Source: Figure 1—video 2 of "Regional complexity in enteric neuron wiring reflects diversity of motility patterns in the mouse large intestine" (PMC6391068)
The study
The authors use calcium imaging with focal electrical stimulation, neuron tracing and immunostaining to compare the wiring of the myenteric plexus (the nerve network in the gut wall) in the proximal and distal colon of adult mice.

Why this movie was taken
It shows the second of two stimulations of a proximal colon preparation; the paired movie shows the first. Repeat stimulations were given 10 min apart. The tissue is a dissected circular muscle and myenteric plexus sheet from a Wnt1-Cre;R26R-GCaMP3 mouse, in which neural crest-derived cells, including enteric neurons and glia, express the calcium sensor GCaMP3 (grey, brighter when calcium rises). A 50 µm tungsten electrode on a fibre tract between ganglia, near the centre of the field, delivers one train (300 µs pulses, 30 V, 20 Hz, 2 s); its exact time is not stated. 5x objective, room temperature, nifedipine to prevent spontaneous muscle contraction. Single panel, 2 images per second, 60 s, clock printed. Scale bar 200 µm.

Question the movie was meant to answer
Does calcium change in the plexus around a second focal stimulation, and if so, when, where and in which cells?

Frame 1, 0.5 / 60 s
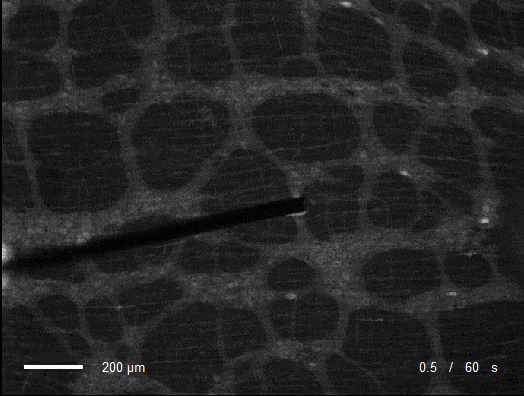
The myenteric plexus controls gut movement from within the wall. Its neurons and glia cluster in ganglia, joined by fibre tracts into a mesh over the circular muscle. Here the ganglia form broad, mostly parallel bands, linked by thinner tracts around openings that expose the muscle. Fine parallel lines crossing these openings are probably nerve fibres running along the muscle.

Known enteric circuits combine sensory neurons, interneurons and excitatory or inhibitory motor neurons. When a neuron fires, calcium enters through voltage-gated channels and GCaMP3 brightens; glia also express the sensor, but typically respond more slowly, to transmitters such as ATP. The electrode tip rests on a thin tract between two ganglia, so the train should excite passing axons. Cell bodies could then respond because their own axons were stimulated or because they received synaptic input, and brightness alone cannot separate the two. Nifedipine blocks L-type channels, quieting the muscle and possibly trimming part of the neuronal calcium signal.

The network looks at rest, with low, fairly even GCaMP3 signal through ganglia and tracts and no bright group of cells around the electrode. The exception is the short piece of tract touching the electrode, which already outshines the other tracts; its axons may still hold calcium from the first train, or the metal may scatter some light there. A few scattered bright spots could be spontaneously active cells or constantly bright ones; one frame cannot tell.

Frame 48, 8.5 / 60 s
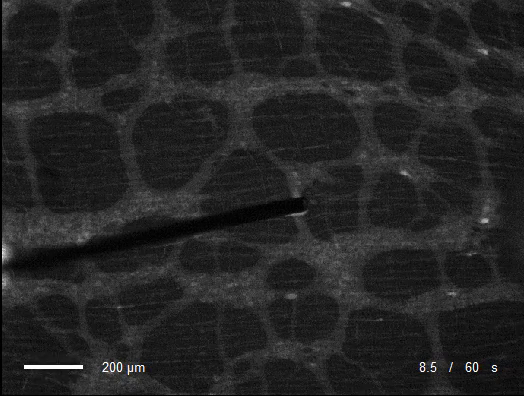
The plexus stays at rest through the first 8.5 s: no ganglion, tract or group of cells around the electrode shows a sustained GCaMP3 rise, so this stretch serves as a baseline. The train has probably not been delivered yet. A train that recruited too few axons to detect would look the same, but a later response would argue against that.

The scattered bright spots noted earlier hold their position and nearly constant brightness. Spontaneously firing neurons would usually brighten and fade over a few seconds, so these are more likely cells with steadily high calcium, perhaps damaged in dissection, or autofluorescent material.

In the ganglion just beyond the tract under the electrode, a few faint rings with darker centres persist. They are probably resting neuronal cell bodies, since GCaMP3 is largely kept out of the nucleus. Any lasting effect of the first train is not visible as ongoing activity here.

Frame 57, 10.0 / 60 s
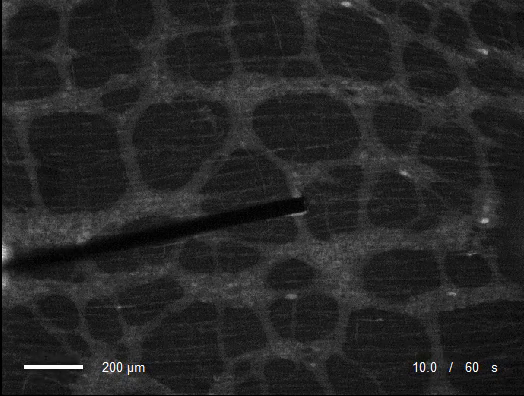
The plexus stays at rest until the very end of this interval. Through 9.5 s the tract under the electrode and the ganglia it joins keep the same GCaMP3 level, and the constantly bright spots are unchanged. In the 10.0 s frame the whole mesh lifts faintly, by about 3%, slightly more in the tracts than over the muscle. That is several times the scatter of the preceding frames, so the train may have just started, with axons taking up their first calcium near the end of this exposure. No cell body in the ganglion just beyond the tract stands out above its surroundings yet.

The directly stimulated axons should respond first. An action potential crosses these few hundred micrometres in well under a second, even in slow unmyelinated fibres, and a 2 s train at 20 Hz would normally build up a clear calcium signal in the cell bodies within a few frames. Silence in the cell bodies therefore fits a train that has barely begun. The secure baseline runs to 9.5 s, with no sign of spontaneous coordinated firing.

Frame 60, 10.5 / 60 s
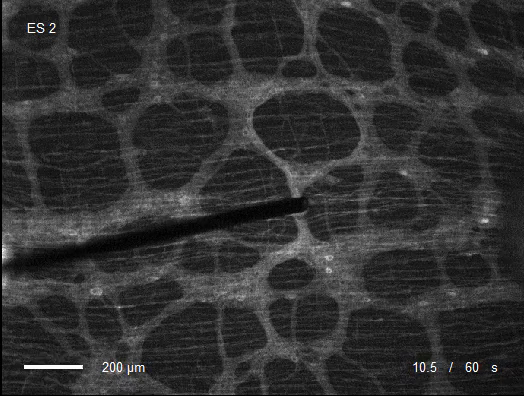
The second train has begun ("ES 2" now shows), and the plexus responds strongly within one 0.5 s frame. GCaMP3 rises most in the stimulated tract on both sides of the electrode and in the branches it feeds, as expected if axons are driven directly and fire in both directions. The signal also rises more weakly across the mesh, and the fine fibres over the muscle stand out, supporting their identity as nerve fibres, probably including motor axons. The sheet has not moved and the constant bright spots do not dim, so neither motion nor a focus change explains the rise.

Only a few cell bodies light up strongly: two bright rings with dark nuclei in the ganglion just beyond the tract, another roughly 800 µm away, and a few beside the electrode shaft. Several dozen more begin to emerge faintly in ganglia throughout the field. These are probably neurons. Such reach in half a second fits conducted action potentials rather than a slowly spreading glial wave. Whether their own axons were stimulated or fast synapses recruited them remains open.

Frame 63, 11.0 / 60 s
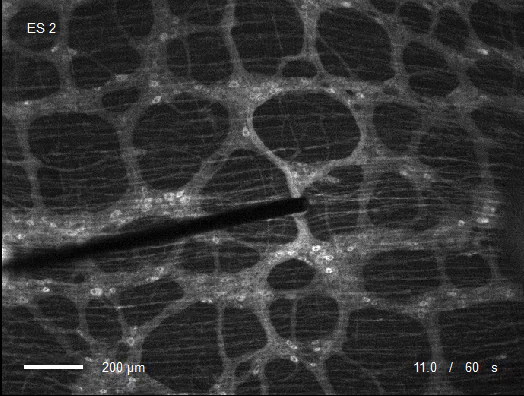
The train is now recruiting many neuronal cell bodies, where half a second ago only a few were bright. Rings with dark nuclei appear in the ganglion just beyond the stimulated tract, clustered 400–600 µm away in the ganglion beside the electrode shaft, and scattered up to roughly 1 mm away. They lie in several parallel ganglia, so activity spreads both along the muscle fibres and across them, with only somewhat fewer cells lighting up on the side beyond the electrode tip.

Axons lead and cell bodies follow. The stimulated tract, its branches and the fine muscle fibres made most of their rise in the first half second, whereas the typical cell body made only a minor part of its rise then and is now loading faster. This fits conducted firing, because calcium builds up more slowly in a large cell body. Many neighbouring cells stay dim, so the current is not simply exciting everything nearby. Wiring probably selects the responders, through their own axons in the tract or through fast synapses; this timing cannot separate the two. The ringed shape and speed favour neurons over glia.

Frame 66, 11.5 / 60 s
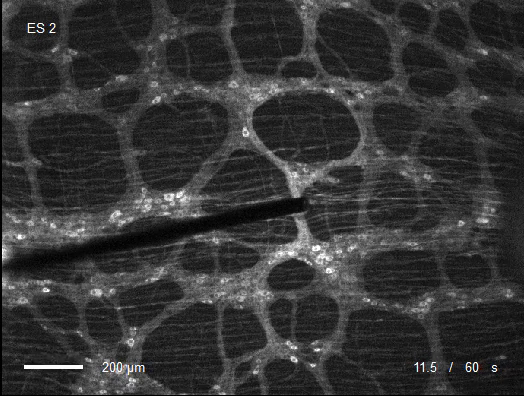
The neuronal cell bodies keep accumulating calcium fast while the axons approach a plateau. Cells that were already ringed brighten, notably the lone neuron at the fork of the stimulated tract and the clusters in the ganglia just beyond the tract and beside the electrode shaft. Fainter neighbours now emerge as rings, so the responding set is still growing. The stimulated tract, its branches and the fine muscle fibres still rise, but only slightly, probably because calcium removal is catching up with entry, or because some axons fail to follow 20 Hz.

If the train began near the ES 2 label, it is still running, so part of this rise is probably just summation of calcium from successive spikes. Later-appearing cells may instead be recruited synaptically, or simply load more slowly.

The side beyond the electrode tip gains responders too, including a small new group in a ganglion about 500 µm away. New responders appear near and far together, with no advancing front, which still argues against a slow glial wave.

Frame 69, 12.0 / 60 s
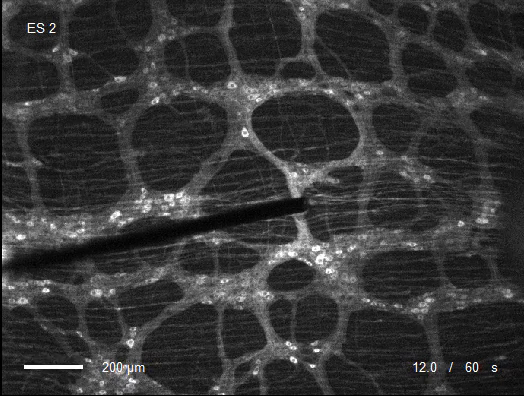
The response is now mostly intensifying in neurons already recruited, with few new responders. The lone neuron at the fork of the stimulated tract brightens again, as do cells in the ganglion just beyond the tract and the pair in the ganglion beside the shaft. The tract and its branches stay roughly level. If the train began near the ES 2 label, it is close to its end, so cell bodies are probably still adding calcium with each spike faster than they clear it, while axons, with more membrane for their volume, sit nearer a balance.

The slower recruitment suggests that most cells this train can reach are already engaged. Dim cells still lie beside bright ones, so the selectivity seen earlier holds at higher calcium. There is no sign of a delayed spread through glia.

The sheet has started to deform. The ganglia on the far side of the fork slide together by about 5 µm along the circular muscle fibres, toward the shaft side, and about 3 µm across them, toward the electrode; the fork moves less, and the electrode not at all. A coherent, graded shift starting while the axons are being driven suggests that motor nerves, or the current itself, are changing muscle force.

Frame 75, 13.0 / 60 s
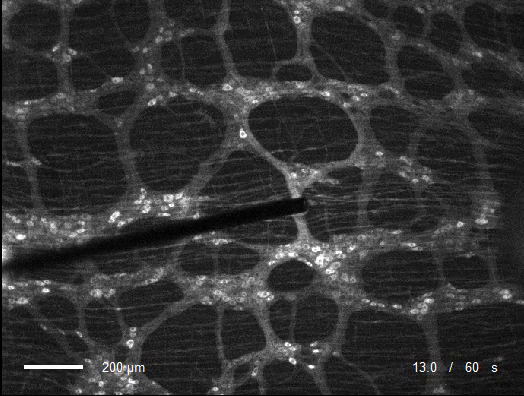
The train has probably just ended: the ES 2 label is gone after roughly its 2 s duration, and axons are clearing calcium while many neuronal cell bodies hold theirs. GCaMP3 falls by about a third of its rise in the tract's branches and the fine muscle fibres, and by about a quarter in the tract itself, whereas the typical cell body, which peaked about half a second ago, has lost little more than a tenth. Axons have more membrane for their volume, so they probably recover faster. Some somata may also still be firing through slow synaptic input. Rings now stand out more clearly partly because the axonal background is fading.

The ganglia on the far side of the fork have moved about 14 µm along the circular muscle fibres and 8 µm across them, progressively over this second, the fork about half as far along the fibres, and the lower ganglia only a few micrometres; the electrode stays put. The sheet is thus being sheared and squeezed, not drifting. This could reflect motor neurons driving muscle contraction despite nifedipine, perhaps using calcium from internal stores, although uneven relaxation is also possible.

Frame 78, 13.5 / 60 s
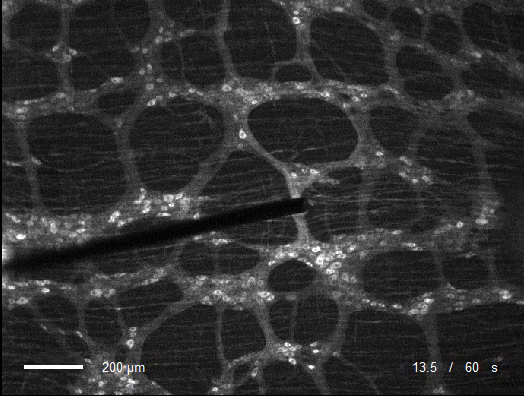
The plexus is in early recovery: axons keep clearing calcium ahead of the cell bodies. GCaMP3 slips a little further in the stimulated tract on both sides of the electrode and in the fine fibres over the muscle, while the neurons in the ganglion just beyond the tract and beside the shaft stay clearly ringed. The lone fork neuron and some of its brighter counterparts dim only slightly, consistent with firing having stopped and slow clearance from large somata. Brief after-firing or slow synaptic input could also prolong their signal, and GCaMP3 itself decays over a sizeable fraction of a second.

No clear new responders appear, and no later wave spreads between the rings, so a glial phase is still not evident.

The pull on the far-side ganglia has nearly stalled, with shifts of only a few micrometres. Whatever force moved them, muscle contraction or uneven relaxation, was therefore brief and is not building now.

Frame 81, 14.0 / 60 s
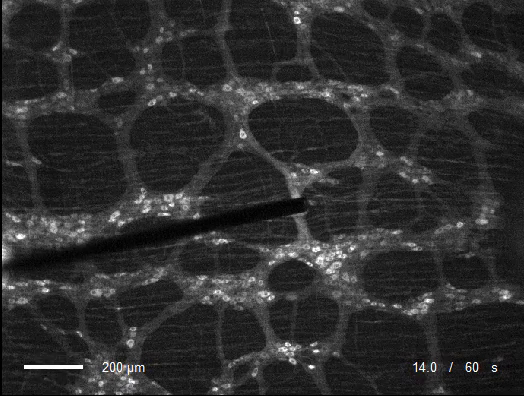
The plexus continues its early recovery, with axons still clearing calcium ahead of cell bodies. GCaMP3 slips further in the branches of the stimulated tract and in many of the fine fibres over the muscle, while the tract itself on either side of the electrode stays above its neighbours. The directly driven axons probably loaded the most calcium and so take longest to return to baseline.

Cell bodies fade unevenly. Many in the far-side ganglia are a little dimmer, but the lone fork neuron and the clusters just beyond the tract and beside the shaft stay clearly ringed, and a small minority still gain signal a second after the label vanished. Such differences could reflect how much calcium each neuron took up, its buffering and pumping, or continued firing from slow synaptic input; half a second of decay cannot tell these apart.

No new group of cells lights up, and no diffuse glial rise fills the ganglia between the rings. The far-side ganglia have passed their furthest excursion and slip back about 2 µm along the circular muscle fibres, so the force that displaced them has stopped growing and is probably easing.

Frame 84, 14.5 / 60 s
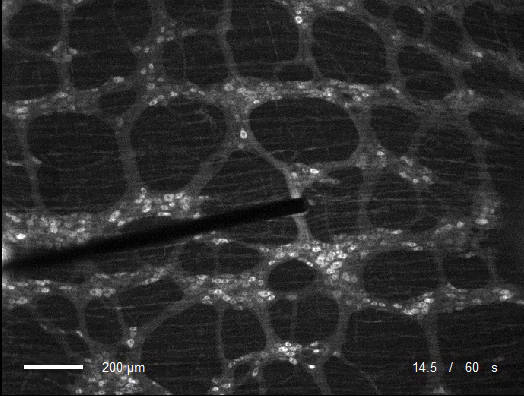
The plexus continues its recovery, with calcium falling further in the stimulated tract and in most cell bodies. The typical soma now holds about two thirds of its peak rise, whereas the branches and fine muscle fibres hold about a third or less. The tract segments on either side of the electrode still outshine neighbouring tracts, so the most strongly driven axons have not yet reached baseline. The lone fork neuron, the bright cell where the tract branches and the clusters just beyond the tract and beside the shaft remain ringed. About 1.5 s after the label vanished, this persistence fits slow clearance from heavily loaded somata, although some after-firing is possible. No diffuse glial rise appears.

The far-side ganglia are now recoiling: they slide about 5 µm back along the circular muscle fibres, and the fork about 1–2 µm, while the lower ganglia barely move. Displacement that reverses within 2 s of the train fits a brief, evoked change in muscle force, with elastic tissue springing back; it does not say whether muscle contracted in one place or relaxed in another.

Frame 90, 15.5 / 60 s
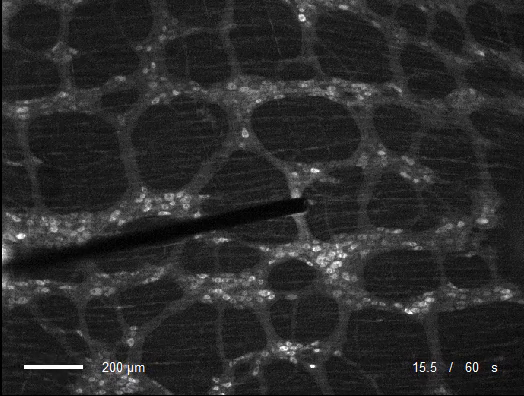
The plexus keeps clearing calcium, about 2.5 s after the ES 2 label vanished. GCaMP3 fades in the lone fork neuron and most far-side neurons, so the typical cell body now holds about half its peak rise, and the axon-filled branches a quarter or less. The stimulated tract still outshines its neighbours where it touches the electrode.

A few neurons run against the trend. The brightest cell in the ganglion just beyond the tract, and a large one about 500 µm away in the lower ganglion on the side beyond the electrode tip, are brighter now than when the train ended. Passive clearance cannot raise calcium, so these cells probably went on firing, perhaps through slow synaptic excitation, or released calcium from internal stores. No diffuse glial rise appears.

The far-side ganglia slide about another 9 µm back along the circular muscle fibres, the fork about half that, while the lower ganglia move little. More than half of the excursion has now been recovered, so whatever muscle force displaced the sheet is fading with the nerve activity.

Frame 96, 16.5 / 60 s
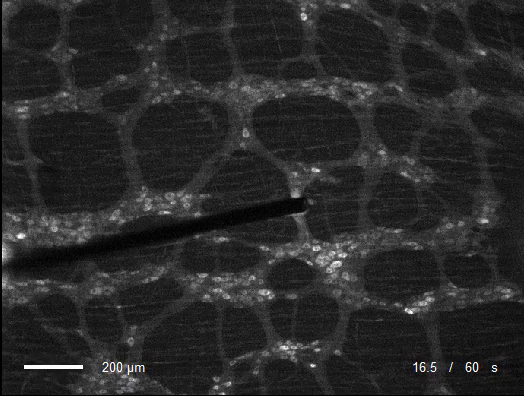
The plexus keeps clearing its calcium load, and the decline is clear in neuronal cell bodies on both sides of the electrode. The lone fork neuron and many far-side neurons fade, and so do cells in the lower ganglia, so that the typical responder holds about a third of its peak rise. The most heavily loaded neurons, just beyond the tract, remain ringed about 3.5 s after the ES 2 label vanished, and the large neuron in the lower ganglion beyond the electrode tip holds its full brightness. Slow clearance explains most cells; these few probably still receive calcium, through continued firing or internal stores. A small cell lying against the electrode tip, lit since the train, also gains slightly instead of fading. No diffuse glial rise appears.

The far-side ganglia complete most of their recoil, sliding a further 5 µm back along the circular muscle fibres to within about 2 µm of where they began, with a slower return across the fibres. The evoked mechanical change thus outlasted the train by about 3 s, longer than the axonal signal but of the order expected for smooth muscle.

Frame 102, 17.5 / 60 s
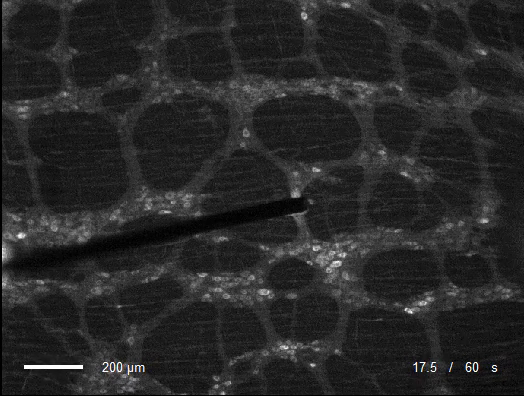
The plexus keeps unloading calcium, and the responding neurons now separate clearly into fast and slow recoverers. The typical responder is down to about a fifth of its peak rise; many cell bodies in the far-side ganglia, beside the shaft and in the lower ganglia sink toward the dim background. A small minority, roughly one in twenty, still hold most of the signal they had when the train ended, including the brightest neuron just beyond the tract and a large one in the lower ganglion beyond the electrode tip. About 4.5 s after the ES 2 label vanished, a plateau this flat is too long for GCaMP3's own decay or for clearance alone, so calcium is probably still entering these cells or being released from stores, for example during slow synaptic excitation. The tract also still outshines its neighbours where it touches the electrode. No diffuse glial rise appears.

The far-side ganglia are back to within about 1 µm of their starting place along the circular muscle fibres and about 4 µm across them. The pull was therefore a reversible event lasting about 6 s, which fits a transient change in muscle force rather than slippage of the preparation.

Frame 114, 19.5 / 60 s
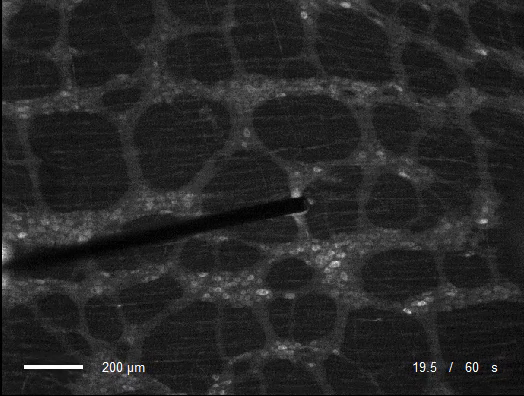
The plexus is returning toward rest: the typical responder now holds under a tenth of its peak rise, about 6.5 s after the ES 2 label vanished. The fork neuron and cells in the far-side, lower and shaft-side ganglia fade into their surroundings. The brightest neurons just beyond the tract have begun to dim, whereas the large neuron in the lower ganglion beyond the electrode tip still holds its plateau. This cell-by-cell tail suggests individual differences in load or continued excitation rather than sustained network firing.

A late response now emerges. One small, compact cell where the stimulated tract enters the ganglion starts to gain signal from about 18 s while its neighbours fade, and the small cell against the electrode tip has also brightened since the train. Onset several seconds after the axons were driven suits a glial cell answering released transmitter, or a neuron with delayed calcium entry.

The tract segments touching the electrode now outlast most cell bodies, so axons do not all recover first. Local calcium overload or mild membrane injury from the current could hold them up.

A second deformation begins. Tissue beyond the electrode tip and in the lower ganglia there slips about 3–5 µm toward the electrode along the circular muscle fibres, while the fork and shaft side move 2–3 µm the other way. Both sides converge on the stimulated tract, which suggests local muscle shortening there.

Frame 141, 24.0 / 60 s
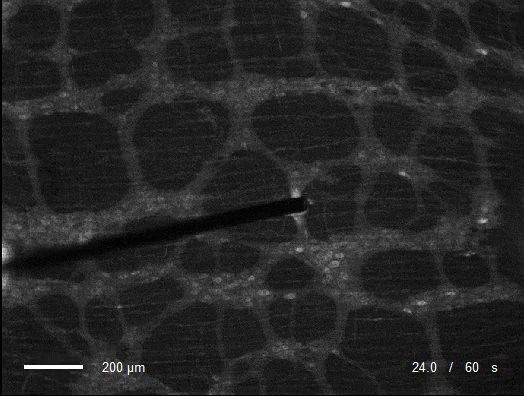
The plexus is close to rest about 11 s after the ES 2 label vanished, as the slowest-recovering neurons also clear their calcium. The lone fork neuron has nearly merged with the background, and the large neuron in the lower ganglion beyond the electrode tip leaves its plateau near 20 s and fades. The cluster just beyond the tract remains ringed but much dimmer. This staggered decline shows no renewed network firing.

The compact cell where the stimulated tract enters that ganglion keeps gaining signal until about 23 s, roughly 12 s after the train began, and then holds it. Enteric glia are smaller than neurons and tend to respond late and gradually (PMC5816811), so a glial cell is plausible, but its shape cannot exclude a neuron with delayed calcium entry. No comparable rise spreads through the ganglia, so this is not a glial wave.

The tract segment on the fork side of the electrode barely dims, which strengthens the case for local calcium overload or membrane injury rather than ordinary axonal recovery.

The second deformation peaks near 21.5 s and then eases. Tissue on the shaft side and beyond the tip each moves about 11 µm toward the stimulated tract along the circular muscle fibres, closing about 900 µm of sheet by roughly 2%, and less than two thirds of this remains at 24 s. Convergence from both sides points to muscle shortening around the stimulated site, perhaps a late excitatory response or a rebound after inhibition.

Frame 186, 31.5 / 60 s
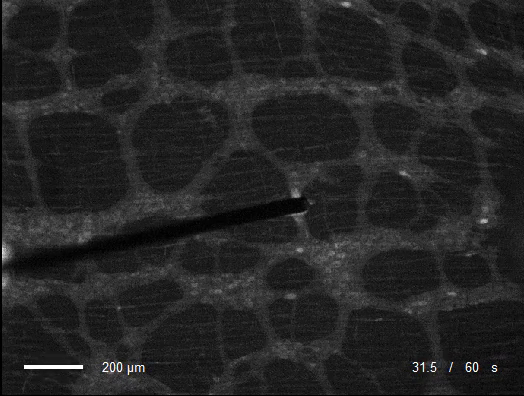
The plexus has nearly finished clearing the calcium evoked by the second train, about 18.5 s after the ES 2 label vanished. The slowest neurons are now following the rest: the cluster just beyond the tract fades steadily to faint rings, and the large neuron in the lower ganglion beyond the electrode tip sinks to a faint remnant. No neuron brightens again, so this fits the end of slow calcium extrusion rather than continued circuit firing. No diffuse glial rise has appeared.

The compact cell where the stimulated tract enters the ganglion holds its plateau to about 28 s and then starts to dim, outlasting the rings beside it, as does the small cell against the electrode tip. That separates them from most recovering neurons but still does not show whether they are glia.

The tract segments at the electrode dim only modestly. Their slow decline suggests that local calcium overload is at least partly reversible, though mild injury remains possible.

The sheet relaxes back: the convergence on the stimulated tract falls by about half, to roughly 3 µm on each side. Some cells in the lower ganglia lose and regain sharpness as it moves, so their flicker is more likely motion or focus than calcium signalling.

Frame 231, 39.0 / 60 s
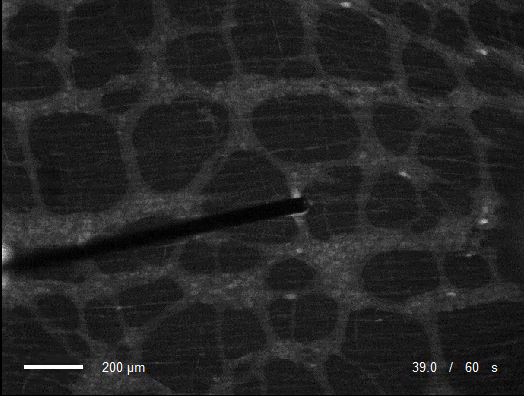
The plexus is essentially back at rest about 26 s after the ES 2 label vanished, with the last calcium-loaded neurons clearing. The cluster just beyond the stimulated tract sinks gradually from faint rings into the resting texture of its ganglion. No cell or ganglion flares again, so the train left no sustained or rebounding circuit activity, and no late diffuse glial rise has appeared.

The compact cell where the tract enters that ganglion, which had stayed bright, now dims steadily too, though it still stands out. Its slow rise and fall make permanent damage unlikely. A glial cell answering released transmitter or a neuron with slow calcium clearance both fit, and a single cell cannot decide between them.

The tract segments touching the electrode remain the brightest stimulated structure and fade only slightly. Their restriction to the contact site fits axons locally overloaded or mildly injured by the current, rather than continued firing, which should also light the connected branches.

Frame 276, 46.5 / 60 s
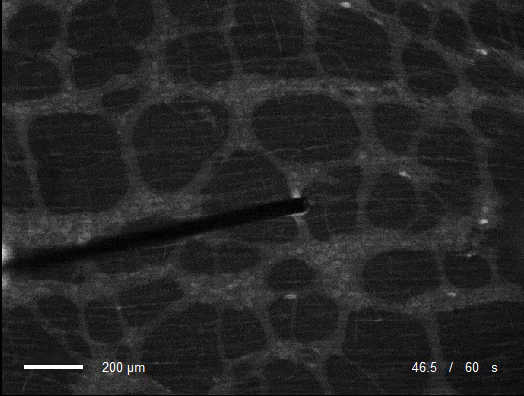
The plexus has now returned almost fully to rest, about 33 s after the ES 2 label vanished, because even its slowest responder has cleared its calcium. The compact cell where the stimulated tract enters the ganglion fades steadily and by 46.5 s barely stands out. The constantly bright spots elsewhere hold their level, so bleaching or defocus is an unlikely cause. Its late, reversible transient of roughly 25 s argues against lasting damage and makes a glial response to released transmitter somewhat more likely, though slow calcium clearance in a neuron still fits.

The last faint rings beside it sink further into the ganglion's resting texture. No cell, ganglion or tract shows a sustained new rise, so the circuit neither rebounds nor begins spontaneous coordinated firing.

Only the tract segments at the electrode remain raised, fading very little. With the connected branches quiet, this is probably local axonal calcium overload or mild injury from the current.

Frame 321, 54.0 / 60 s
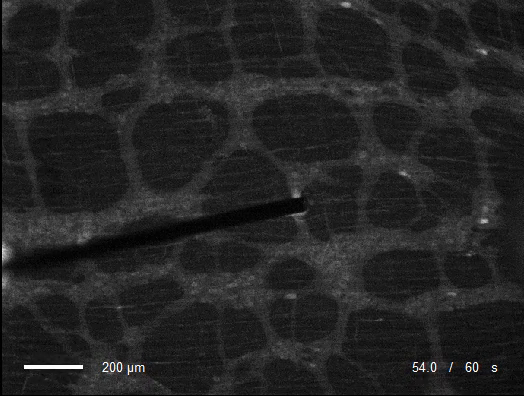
The plexus stays at rest about 41 s after the ES 2 label vanished: no cell body, ganglion or connecting tract shows a sustained GCaMP3 rise, and the slight changes in the ganglia beside the shaft are no larger than frame-to-frame flicker. The late-responding compact cell has not brightened again, so its transient was a single event rather than the start of an oscillation. The evoked response was therefore self-limiting, and this circuit does not keep itself active once its axons stop being driven. No delayed glial wave has appeared, although weak or sparse glial signals could be missed at this magnification.

The tract segments touching the electrode lose a little more signal but remain clearly above their level before the train, by roughly 30% on the fork side and 20% on the other. Light reflected by the metal can account for a constant part of this glow, as it does along the distant shaft, but not for a lasting increase with the electrode stationary. The contacted axons have therefore probably not yet restored their resting calcium, through overload or mild injury.

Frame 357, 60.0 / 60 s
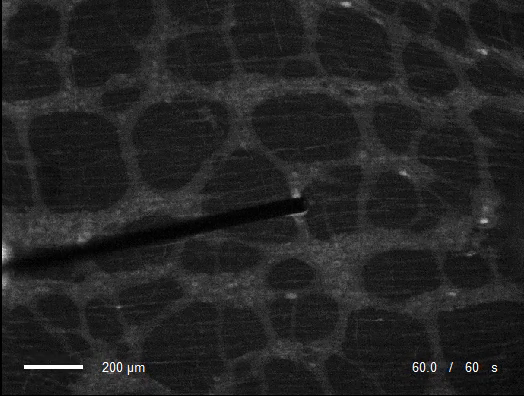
The plexus ends the recording at rest, about 47 s after the ES 2 label vanished. From 54 to 60 s no neuron, ganglion or connecting tract shows a sustained GCaMP3 rise. The ganglion just beyond the stimulated tract keeps only its faint resting texture, and small changes around the fork are no larger than flicker or slight focus shifts. The glow in the tract at the electrode also holds steady, still above its level before the train, so the contacted axons are probably the one part not fully recovered.

The second train therefore evoked one self-limiting response: axons within 0.5 s, then selected neurons up to about 1 mm away loading over the next 2 s, with most cleared within about 10 s and the slowest taking tens of seconds. The muscle sheet was displaced twice and returned both times. This pattern fits conducted firing followed by calcium removal, without re-excitation or a visible glial wave. Whether the neurons fired through their own axons or through synapses would need a synaptic blocker such as hexamethonium.

